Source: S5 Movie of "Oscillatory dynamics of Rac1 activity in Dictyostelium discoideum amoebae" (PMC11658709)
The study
The authors film the small GTPase Rac1 in its active, GTP-bound form in living Dictyostelium discoideum amoebae, and build a reaction-diffusion model of how Rac1 and its partner proteins exchange between the membrane and the cytoplasm.

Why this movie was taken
It is one of a set of example recordings describing where active Rac1 is found in single cells over several minutes. The cell is a vegetative, unstimulated amoeba of the AX2 strain expressing one probe, DPAKa(GBD)-DYFP, a fluorescent protein fused to a domain that binds Rac1-GTP. Brighter grey means more probe, taken as more active Rac1. There is a single greyscale panel from a confocal microscope; the optical section is about 1 µm thick through a cell typically 5-10 µm thick. The printed clock runs from 0 to 430 s over 251 frames, so about 1.7 s per frame if evenly spaced. No scale bar is visible in the two frames checked.

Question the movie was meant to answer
How is active Rac1 distributed along the cell edge, and does this distribution change over time?

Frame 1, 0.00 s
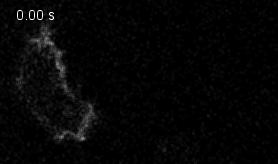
A crawling Dictyostelium amoeba uses Rac1 as a membrane switch. Exchange factors (GEFs) load Rac1 with GTP, and GAPs make it hydrolyse that GTP. From other work, Rac1-GTP acts through the SCAR/WAVE complex to drive Arp2/3 actin branching in protrusions and macropinocytic cups, and it also recruits IQGAP-related DGAP1 with cortexillin to quieter cortex at the flanks and rear. Inactive Rac1 can be extracted into the cytosol, where it diffuses quickly, so distant parts of the membrane share one pool. The DPAKa(GBD) probe binds only the GTP form, and the movie asks whether an unstimulated cell, with no external gradient, arranges and rearranges active Rac1 by itself.

At the start, this cell is already asymmetric. Probe lines the cortex over a dim cytoplasm, and it is richest at both narrow ends and along one long flank, while the opposite flank carries only faint, broken signal. One end bears short, irregular projections; at the other, enriched membrane curves inward between two corners, possibly a shallow cup or two neighbouring protrusions. Active Rac1 therefore occupies several domains rather than a single front. Signal is weak and noisy, so small beads along the edge may not be real clusters, and one frame cannot show which end leads.

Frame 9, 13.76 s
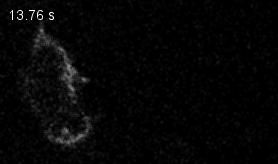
The cell is probably completing a small macropinocytic cup at its broad end. The inward curve seen at the start narrows over about 9 s into a tight, probe-lined fold, then separates from the edge as a compact internal spot, while the membrane outside it becomes one smooth, rounded arc. This favours a cup over two neighbouring protrusions, with Rac1-GTP still on the internalised membrane. A fold still connected outside this thin section could look the same, and no fluid marker confirms sealing.

The long-flank domain persists, but signal fades between it and the broad end, separating the two. From that flank a short projection emerges within the last few seconds, with probe at its tip, consistent with local Rac1-driven actin assembly. The opposite end tapers to a thin point, still enriched, while the other flank stays weak. Active Rac1 thus keeps several domains for 14 s while the membrane within them remodels in seconds, without one dominant front.

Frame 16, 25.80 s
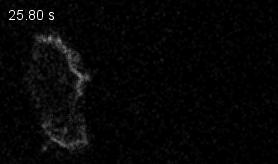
The cell keeps Rac1-GTP along one flank and both ends while reshaping the membrane beneath it. The flank projection stops extending after about 17 s; its tip hardly moves, but the neighbouring cortex advances and the base widens, turning the spike into a probe-lined corner. Actin assembly has probably spread along the active domain rather than pushing only at the tip. By 24-26 s a faint arc also bulges outside the bright flank line, possibly a ruffle or a small new cup.

The pointed end withdraws and blunts without losing probe, so enrichment there does not guarantee extension. At the broad end, the internal spot blurs into the edge by about 17 s and is then lost, making the earlier macropinosome reading less certain: it may have shed Rac1-GTP, left the section or rejoined the surface. This end flattens and, from about 22 s, puts out a small projection at one corner. The opposite flank stays weak, so the side-to-side asymmetry persists.

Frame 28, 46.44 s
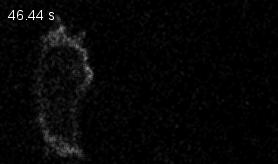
The cell has probably taken up a small macropinosome from its Rac1-active flank. The faint outer arc thickens and encloses a space against the inner line by about 29-33 s, then becomes the new smooth cell edge. By 36-43 s a rounded, probe-marked patch lies just inside it, and by 46 s it has nearly gone. This favours a cup over a simple ruffle: the arc would be its lip and the inner line its floor. Fading fits Rac1 inactivation on internalised membrane, but departure from the thin section would look similar.

Both ends then extend. The formerly withdrawn pointed end puts out irregular, probe-rich projections from about 36 s, probably ruffles. At the broad end, the corner projection lengthens until about 33 s, then merges into a thicker active zone. From 29 s that domain also reaches up the adjoining part of the weak flank while fading on the other side, so Rac1-GTP domains shift along the cortex without choosing one front.

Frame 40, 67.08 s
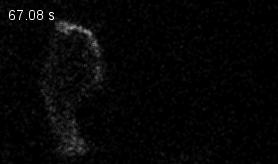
The cell is becoming more polarised, with one Rac1-active crescent now probably acting as its front. The formerly pointed end first holds two probe-rich corners with a sharply lined hollow between them (about 50-57 s). The hollow fills with a thick active patch by 60 s, and by 67 s the end and adjoining flank form a rounded, outward-moving arc. Actin assembly has probably pushed the hollow outward; a closing cup is possible, but no vesicle is seen to detach there.

The broad end extends a brief projection near 53 s, then withdraws it and narrows below a waist. Its probe-lined rim becomes diffuse, suggesting local Rac1 inactivation, although membrane cut obliquely would also blur. Competition for limited Rac1 or its activators could link this loss to the crescent, but the movie does not test that.

A small spot inside the flank at 53-57 s suggests the earlier macropinosome may have drifted through the section, so its fading need not mean Rac1 inactivation.

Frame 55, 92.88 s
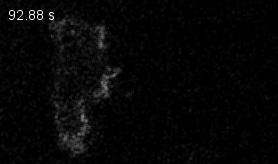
The cell breaks its single Rac1-active crescent into patches, but they stay on the same side, so the front suggested at 67 s is fragmented rather than abandoned. The crescent stays nearly continuous until about 79 s. Then the formerly pointed end turns diffuse and weak, while a short probe-rich strip survives on the adjoining flank. Local GAP activity or loss of Rac1 activators could do this, although membrane tilting through the thin section would also blur the end. Across the interval, edge signal above cytoplasm on this side stays about twice that of the opposite side, and the cell shifts roughly an eighth of its width toward it.

Activity meanwhile builds at the flank's shoulder above the waist. A compact patch forms there by 75-79 s, and from about 83 s a probe-lined projection grows out of it, then bends by 93 s, so Rac1-GTP accumulates before the membrane extends, consistent with SCAR/WAVE-driven actin assembly. A thinner projection at the crescent's corner first appears as an isolated tip at 70-72 s, probably entering the section from above or below, and is gone by about 89 s.

Below the waist, Rac1-GTP returns along the same-side membrane from about 70 s, so the earlier loss was brief.

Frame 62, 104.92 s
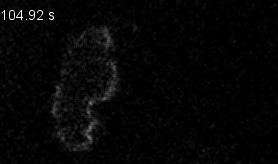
The cell turns its Rac1-active shoulder from a thin projection into a broad, rounded lobe. The bent projection is absorbed into a thick, probe-rich patch by about 96 s, which thins into a smooth outward arc by 103 s. As at the earlier spike, actin assembly has probably spread along the active domain. A detached tip beside the shoulder at 93-95 s disappears as the patch consolidates. It could be the second lip of a cup, but no internalised vesicle is clearly visible.

Rac1-GTP now runs almost continuously from this lobe through the waist, which sharpens into a notch, to the broad end. Enriched membrane therefore also lines a concave region, where the probe cannot tell SCAR/WAVE-linked protrusion from DGAP1-linked cortex.

The formerly pointed end loses its far corner and rounds up from about 101 s, probably by retraction. The weak flank meanwhile bows outward near the broad end and gains a probe line, so the side-to-side asymmetry softens. Steeper membrane in this thin section could also sharpen that line.

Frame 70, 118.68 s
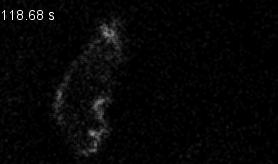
The cell switches off Rac1 along its newly formed lobe and builds activity at its ends and in the waist. The lobe's crest fades from about 110 s and is barely lined by 117 s, so this Rac1-active lobe lasted only about 10-15 s. The notch at its base stays enriched as it becomes shallower and shifts outward. It may be a cup floor or DGAP1-linked cortex; the probe cannot decide.

The formerly pointed end, rounding up earlier, narrows again and extends. Probe gathers there from about 107-110 s and forms a compact patch by 117 s, probably supporting renewed actin-driven protrusion. The broad end loses signal on its weak-flank side while its waist-side membrane thickens into folds, still joined to the edge, so uptake is unproven.

The once-weak flank carries a longer probe line, reaching toward the pointed end, while the flank across from it is now faint. The early side-to-side asymmetry has therefore partly reversed. Redistribution of shared Rac1 or its activators could explain this, although membrane tilt may contribute to the fading.

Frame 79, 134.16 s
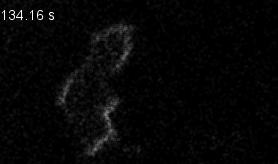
The cell turns its formerly pointed end into a broad Rac1-active lobe. The compact patch there spreads diffusely by about 124 s as the end widens, then thins by 129-134 s into a rim around a dim interior, strongest on the adjoining flank. This repeats the shoulder's earlier patch-to-rim sequence and probably reflects actin assembly spreading across the end, followed by loss of Rac1-GTP from its centre.

At the waist, the enriched notch shifts outward, and from about 127 s its upper lip forms a short projection. Protrusive, SCAR/WAVE-linked activity is therefore likely at that lip; the concave part remains ambiguous. The broad end's folds straighten into a continuous probe line with no visible vesicle, which weakens an uptake reading.

The once-weak flank's domain shortens to mid-cell as the edge below it draws inward and dims. Three active domains now alternate along a sinuous cell, separated by weak membrane, still without a single front.

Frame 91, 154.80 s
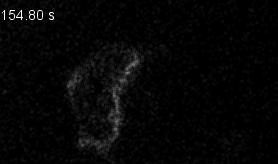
The cell merges two of its three Rac1-active domains into one nearly continuous band along its original active flank, largely restoring the early side-to-side asymmetry. The weak gap above the waist narrows from about 144 s and is almost bridged by 155 s, while the notch straightens. Rac1 activation may be spreading into the gap, but retraction of the formerly pointed end also brings the domains together. Its crest becomes diffuse as it withdraws, and the domain on the opposite flank weakens, so the reversal was temporary. Shared Rac1 or activators could link these changes.

At the broad end, a corner projection extends by 141-144 s beside a thick, probe-rich fold, then fades as the edge rounds out. A cup is possible, but no sealed vesicle is seen there. Just above it, an inward kink at 148-151 s leaves a small patch inside the membrane, perhaps another shallow cup. A thin projection from the retracting end near 151 s is barely visible by 155 s.

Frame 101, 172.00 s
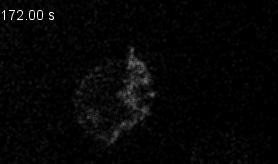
The cell concentrates Rac1-GTP into one broad domain and turns that flank into a ruffling surface, probably a large macropinocytic cup. The two flank domains join into a nearly continuous band by 158-160 s, kinked where they meet. Signal on the opposite flank and broad end then fades by about 163-167 s as the elongated cell rounds up. Competition for shared Rac1 or activators could link gain and loss, though rounding may also tilt membrane through the section.

The membrane changes after the domains merge: a small probe-tipped projection leaves the lower flank at 163 s, the band crumples into folds by 167 s, and the flank pushes outward. By 172 s a broken outer arc with an isolated bright tip faces a thick inner patch across a dim space. These could be a cup's lips and floor, built by SCAR/WAVE-driven actin; overlapping ruffles enclosing cytoplasm would look similar, and closure is not shown. A thin spike also extends from the formerly pointed end. This is the strongest single-sided polarity since the crescent at 67 s.

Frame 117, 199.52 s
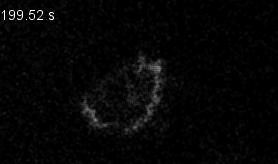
The cell fills out its ruffled flank and adds a second, opposing Rac1-active domain. The ruffle's faint outer arc is lost by about 177 s, while the inner line does not stay put: it sharpens and moves steadily outward, about a fifth of a cell width between 172 and 186 s, and by 196 s reaches roughly where the arc had been. Actin assembly has probably carried the cortex forward into the ruffled zone. A compact probe-marked patch stays behind inside the cell at 177-182 s as the edge moves away from it, then fades. It may be a small macropinosome from this ruffle; no sealed ring or large vesicle is resolved.

Across the cell, near the broad end, a patch becomes a spiky fold by 181 s, then a sustained probe-lined edge. A small spot lies clear inside it at 184-191 s and fades by 194 s, possibly another macropinosome.

The weak flank gains only a faint line, gone by 200 s. Two domains remain, with a small gap at the broad end. The original flank puts out a thin, probe-tipped projection at 189-194 s and keeps advancing, with a probe-rich patch between two corners at its upper end, perhaps a new shallow cup. The second domain therefore softens the single-sided polarity without abolishing the first, which remains the leading side.

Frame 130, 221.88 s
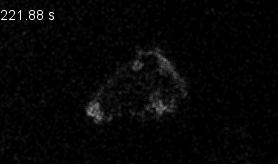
The cell probably takes in a small macropinosome at its formerly pointed end, the clearest example so far. The suspected cup deepens into a probe-lined U between two lips by 203-206 s, rounds into a ring at the edge by 210 s, and lies inside by 222 s beneath a thin new rim. This fits Rac1-driven lips meeting and sealing; Rac1-GTP remains on the ring for about 12 s after it rounds up. A connection outside the section cannot be excluded.

The original flank folds at 206-210 s, then splits its domain. Its upper part advances from about 215 s as a probe-lined lobe, probably pushed by branched actin. Its lower part becomes a patch around a small hollow, then turns diffuse by 222 s: another cup or folded ruffle, with no resolved vesicle.

The broad end draws inward and loses its probe line, while the opposing domain contracts into a dense corner patch, perhaps partly through membrane crowding as the edge retracts. The two domains at 200 s have become three, around a roughly triangular cell.

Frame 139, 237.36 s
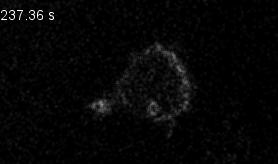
The cell sharpens a direction it already had, with the original flank as its probable front and the opposing corner as its tail; since the start it has moved more than one of its own widths toward that flank. Rac1-GTP joins the upper flank to its lower end in a nearly continuous band by about 227-230 s, and the lower end advances as a rounded lobe, probably pushed by branched actin. The opposite side draws inward, fastest after 234 s, leaving the corner patch as a probe-rich knob on a faint neck. Active Rac1 therefore persists in a trailing region, where DGAP1-cortexillin cortex or crowded, folded membrane is likelier than protrusion; the probe cannot separate these.

The lower-flank patch, earlier without a resolved vesicle, resolves into a ring by about 227-229 s, with its dark centre clearest at 236-237 s. It is probably a second macropinosome, though it still lies close to the edge, so sealing is unproven. The first ring dims by 224 s and is lost by 227 s, through Rac1 inactivation or departure from the section. A thin process also appears below the lobe at 236-237 s.

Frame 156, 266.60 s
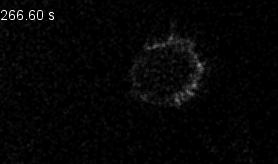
The cell loses its tail and rounds up while still advancing: over this interval the rear edge shifts forward by about half a cell width, more than twice as far as the front. The trailing knob stays compact at 242 s, fades to less than half by 248 s and is gone by 251 s; rear retraction is likely, though it may also have left the thin section. Rac1-GTP remains richest on the original flank and formerly pointed end, where membrane pushes outward, but the asymmetry is weaker than in the ruffling flank at 172 s. The opposite side carries a thin, nearly continuous probe line at 248-256 s, then fades, so low-level Rac1-GTP appears there without protrusion; steeper membrane during rounding could also sharpen it.

At the leading shoulder, a hollow between two corners deepens by 251 s and its lips flare by 256 s. A faint outer arc then becomes the new edge by 267 s as the inner line is lost. As no vesicle appears, an actin-driven ruffle spreading forward is as likely as a cup. At the domain's lower end, a hooked fold at 261 s thickens into several folds, marking a second ruffling site.

The lower ring loses its outline between 237 and 239 s, leaving a diffuse patch that is gone by about 244 s. So abrupt a loss suggests it drifted out of the section or collapsed, though quick Rac1 inactivation is possible; its sealing remains unproven.

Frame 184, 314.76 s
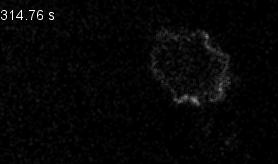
The cell keeps crawling toward its original flank, moving about a third of its own width, and the step resolves into front first and rear second. Its front gains most ground by about 290 s, then slows, while the opposite side barely moves until after 282 s and then follows steadily. This order fits Rac1-driven actin pushing first and rear retraction following; the rear carries a thin probe line at 282-290 s that later weakens.

The front remodels throughout. Corners, a hollow and a lower-end projection at 275-282 s give way by 290 s to a thick, folded patch. Within it, a small loop on the upper flank at 286-287 s condenses into a bright spot that by 294 s lies just inside a new outer edge, and fades by about 298 s. It could be a small macropinosome or a cup floor; no sealed ring persists. By 299 s the patch thins into a rimmed lobe, repeating the earlier patch-to-rim sequence.

A very dim neighbouring cell, which has been creeping along nearby, meets the lower end from about 290-300 s. The lower-end patch stays diffuse until about 306 s, then by 315 s becomes a sharp, inward-curving arc between two corners, so it may be a new cup or a local response to contact. A gap now separates it from the flank, and the shoulder above carries an enriched concave line. The formerly pointed end turns diffuse. One advancing side thus contains several Rac1-GTP domains rather than a uniform front.

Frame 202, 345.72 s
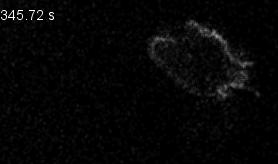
The cell concentrates its advance in a ruffling site on the lower part of its original flank, while a second Rac1-active lobe forms at the far corner of its formerly pointed end. The flank domain sharpens by about 320 s and sends out a small projection, which broadens into a forked ruffle above a probe-lined notch by 330-335 s. By 346 s, projections border a compact, partly ring-like patch, possibly a cup forming between actin-driven lips; no internalised vesicle is seen. The flank's concave shoulder stays enriched until about 340 s, then straightens outward.

At the opposite corner, a thin line thickens into a patch by 330-335 s, then resolves into a rounded rim, repeating the patch-to-rim sequence. Weak membrane separates this lobe from the shoulder. The cell elongates between its two active regions as the lower end draws in.

The suspected lower-end cup flattens and loses probe by 325 s without a vesicle, so a transient fold is likelier.

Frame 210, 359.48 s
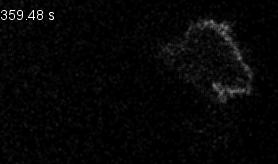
The cell settles its two-ended state in favour of the original flank, and the far-corner lobe probably becomes the trailing end. That lobe's rim narrows to a point by about 351-353 s, then turns diffuse and draws inward by 359 s, as the adjoining weak flank loses its line. Local Rac1 inactivation followed by rear retraction fits; membrane tilting through the thin section could add to the blur.

On the flank, the suspected cup resolves without a vesicle: its projections and ring-like patch merge into one angular, probe-lined corner by 351 s, so a ruffle filled out by spreading actin assembly is likelier. Rac1-GTP then runs almost continuously from shoulder to corner. The shoulder thickens into a patch at 351-354 s and becomes a rounded, outward arc by 359 s, another patch-to-rim sequence.

At the lower end, a forked, probe-rich fold persists throughout and joins the corner along a thin enriched line. It faces the dim neighbouring cell, so it could be a contact site as well as a small cup or crowded membrane; the probe cannot separate these.

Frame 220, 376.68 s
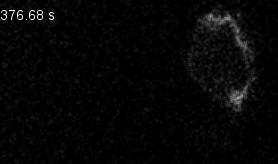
The cell finishes retracting its rear while its Rac1-GTP stays on the leading side. The far-corner lobe is drawn in by about 365-368 s, supporting its reading as the tail, and the weak flank rounds up with only a faint probe line. The rear edge moves forward by about a third of a cell width while the leading edge hardly advances, so this step is mostly rear retraction behind a held front; edge signal above cytoplasm is still more than twice as high on the leading flank as opposite it.

Along that side, activity concentrates toward the two ends. At the lower end, the fork separates. Its inner limb shrinks to a small internal spot by 368-372 s and is gone by 377 s, possibly a macropinosome, though no ring appears. Its outer limb pushes outward and condenses into a dense patch, probably actin-driven. The formerly pointed end flattens into a thick active band between two corners by 368 s, then advances with a slight hollow, perhaps a new shallow cup.

Between these ends, the mid-flank loses its sharp line from 368 s and bulges faintly outside it. Local Rac1 inactivation or a ruffle tilted through the section could explain this.

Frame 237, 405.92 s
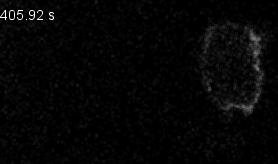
The cell may take in another small macropinosome at its lower end, then gathers Rac1-GTP back along its original flank. A small probe-lined ring lies just inside that end at about 382 s, as the dense patch there thins, so the patch may have been a closing cup; the ring could also be the spot seen inside this end near 370 s returning to the section. It is sharp for only two or three seconds, blurs by 387 s and is lost by about 401 s, through Rac1 inactivation or departure from the section. The membrane outside it, still facing the dim neighbouring cell, broadens into a probe-lined edge.

The formerly pointed end ruffles into a folded corner patch by 387-392 s, becomes a rim by 396 s, then fades and withdraws, repeating the patch-to-rim sequence without a clear vesicle.

A gap in the mid-flank separates two domains until about 392 s, then closes. After a diffuse outward bulge at 401 s, probably a ruffle, a nearly continuous active band lines the flank. The opposite side follows forward; its faint probe line may partly reflect steeper membrane.

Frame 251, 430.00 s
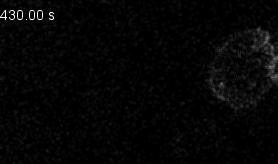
The cell gathers its Rac1-GTP at mid-flank and ruffles outward there, possibly beginning another macropinocytic cup, while its lower end switches off. The upper flank thickens into a patch by 409-414 s. From about 413 s a small projection appears at mid-flank, and by 418 s the membrane kinks inward beside it. The projection lengthens by 421 s and becomes a folded, probe-rich patch with an outward bulge by 427-430 s. Branched actin probably drives this, but the bulge leaves the field, so neither its full shape nor any closure can be judged.

The lower end's hollow flattens into a smooth arc by 418 s without a vesicle, then fades to a diffuse edge. Local Rac1 inactivation or competition for shared activators fits; membrane tilt as the cell rounds up could contribute. The rear follows the flank forward, with only a weak line.

Over 430 s, domains formed, merged, split and vanished within seconds to tens of seconds, but mostly on one side. The half facing the original flank held about two-thirds of the edge signal, and the two flanks came near parity only around 115-134 s. The cell moved more than two of its widths that way, so its fine Rac1 pattern was restless while its polarity persisted.

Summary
Rac1 cycles between GTP-bound and GDP-bound states. From other work, Rac1-GTP drives Arp2/3 actin branching through SCAR/WAVE and recruits DGAP1-cortexillin to quieter cortex, while inactive Rac1 shares a fast-diffusing cytosolic pool. This unstimulated amoeba kept most active Rac1 on one side for 430 s and crawled more than two of its widths that way. Within that side the pattern was restless. It began as a flank with both ends, formed a crescent by 67 s and fragmented by 93 s. The flanks came near parity at about 115-134 s, when domains alternated along the edge, and one ruffling flank dominated again at 172 s. A second, opposite domain appeared by 181-200 s and shrank into a probe-rich tail that was lost by 251 s. A far-corner lobe at 330-346 s was likewise drawn in as a tail. From about 290-300 s a very dim neighbouring cell lay against the lower end. Protrusions were probably pushed by actin, which was not imaged. Several cups formed, and small macropinosomes were probably taken up near 208-222 s and 227-237 s, though sealing was never proven.

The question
Active Rac1 is uneven along the edge, and at large scale its position is stable: the half of the cell facing the original flank holds about two-thirds of the edge signal on average, and the direction of strongest signal stays within 60 degrees of its mean for most of the movie. Finer structure changes: one to three or more domains form, merge, split and vanish within seconds to tens of seconds. The frames at 0, 67, 172, 359 and 406 s show the lasting side; those at 134 and 222 s show the exceptions. In another recording of the same set a domain travels right round the edge, which does not happen here. The movie answers clearly for this cell's probe pattern, but only partly for Rac1-GTP itself. Without a membrane reference, folding, tilt through the thin section and noise also alter brightness. Contact with the neighbour may shape the late lower-end domains, and one cell cannot show how typical this is.

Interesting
1. The leading side lasted for minutes although individual domains lasted seconds. A slower polarity memory might bias where domains reappear; from other work, uncued Dictyostelium persist by splitting new pseudopods alternately right and left near the existing one [PMC2920832]. The lasting side and displacement are clear, and the neighbour's independent path argues against stage drift; memory is a guess from one cell. Tracking many isolated cells, with myosin II or PI3K/PTEN markers, would test it.

2. Domains repeatedly went from a compact patch to a probe-lined rim as the membrane advanced (96-103, 117-134, 290-299, 330-346 s). Rac1 might be inactivated behind a spreading activation edge, or folded membrane might simply flatten. The sequence is moderately certain, its cause uncertain. Two-colour volume imaging with a membrane marker and LimE for actin, and comparison with GAP mutants, would help.

3. Two probe-lined rings behaved alike: one kept its probe from about 208 to 222 s, the other from about 227 to 237 s, and each then lost most of its signal or outline within a few seconds. Rac1 may stay active briefly after uptake and then switch off quickly; from other work, active Rac covers the cup interior as well as its rim [PMC7416115], so a fresh vesicle could carry it. Confidence is low to moderate, because sealing is unproven and either ring may have left the section. Fluid-phase dextran with fast volume imaging would time sealing against probe loss.

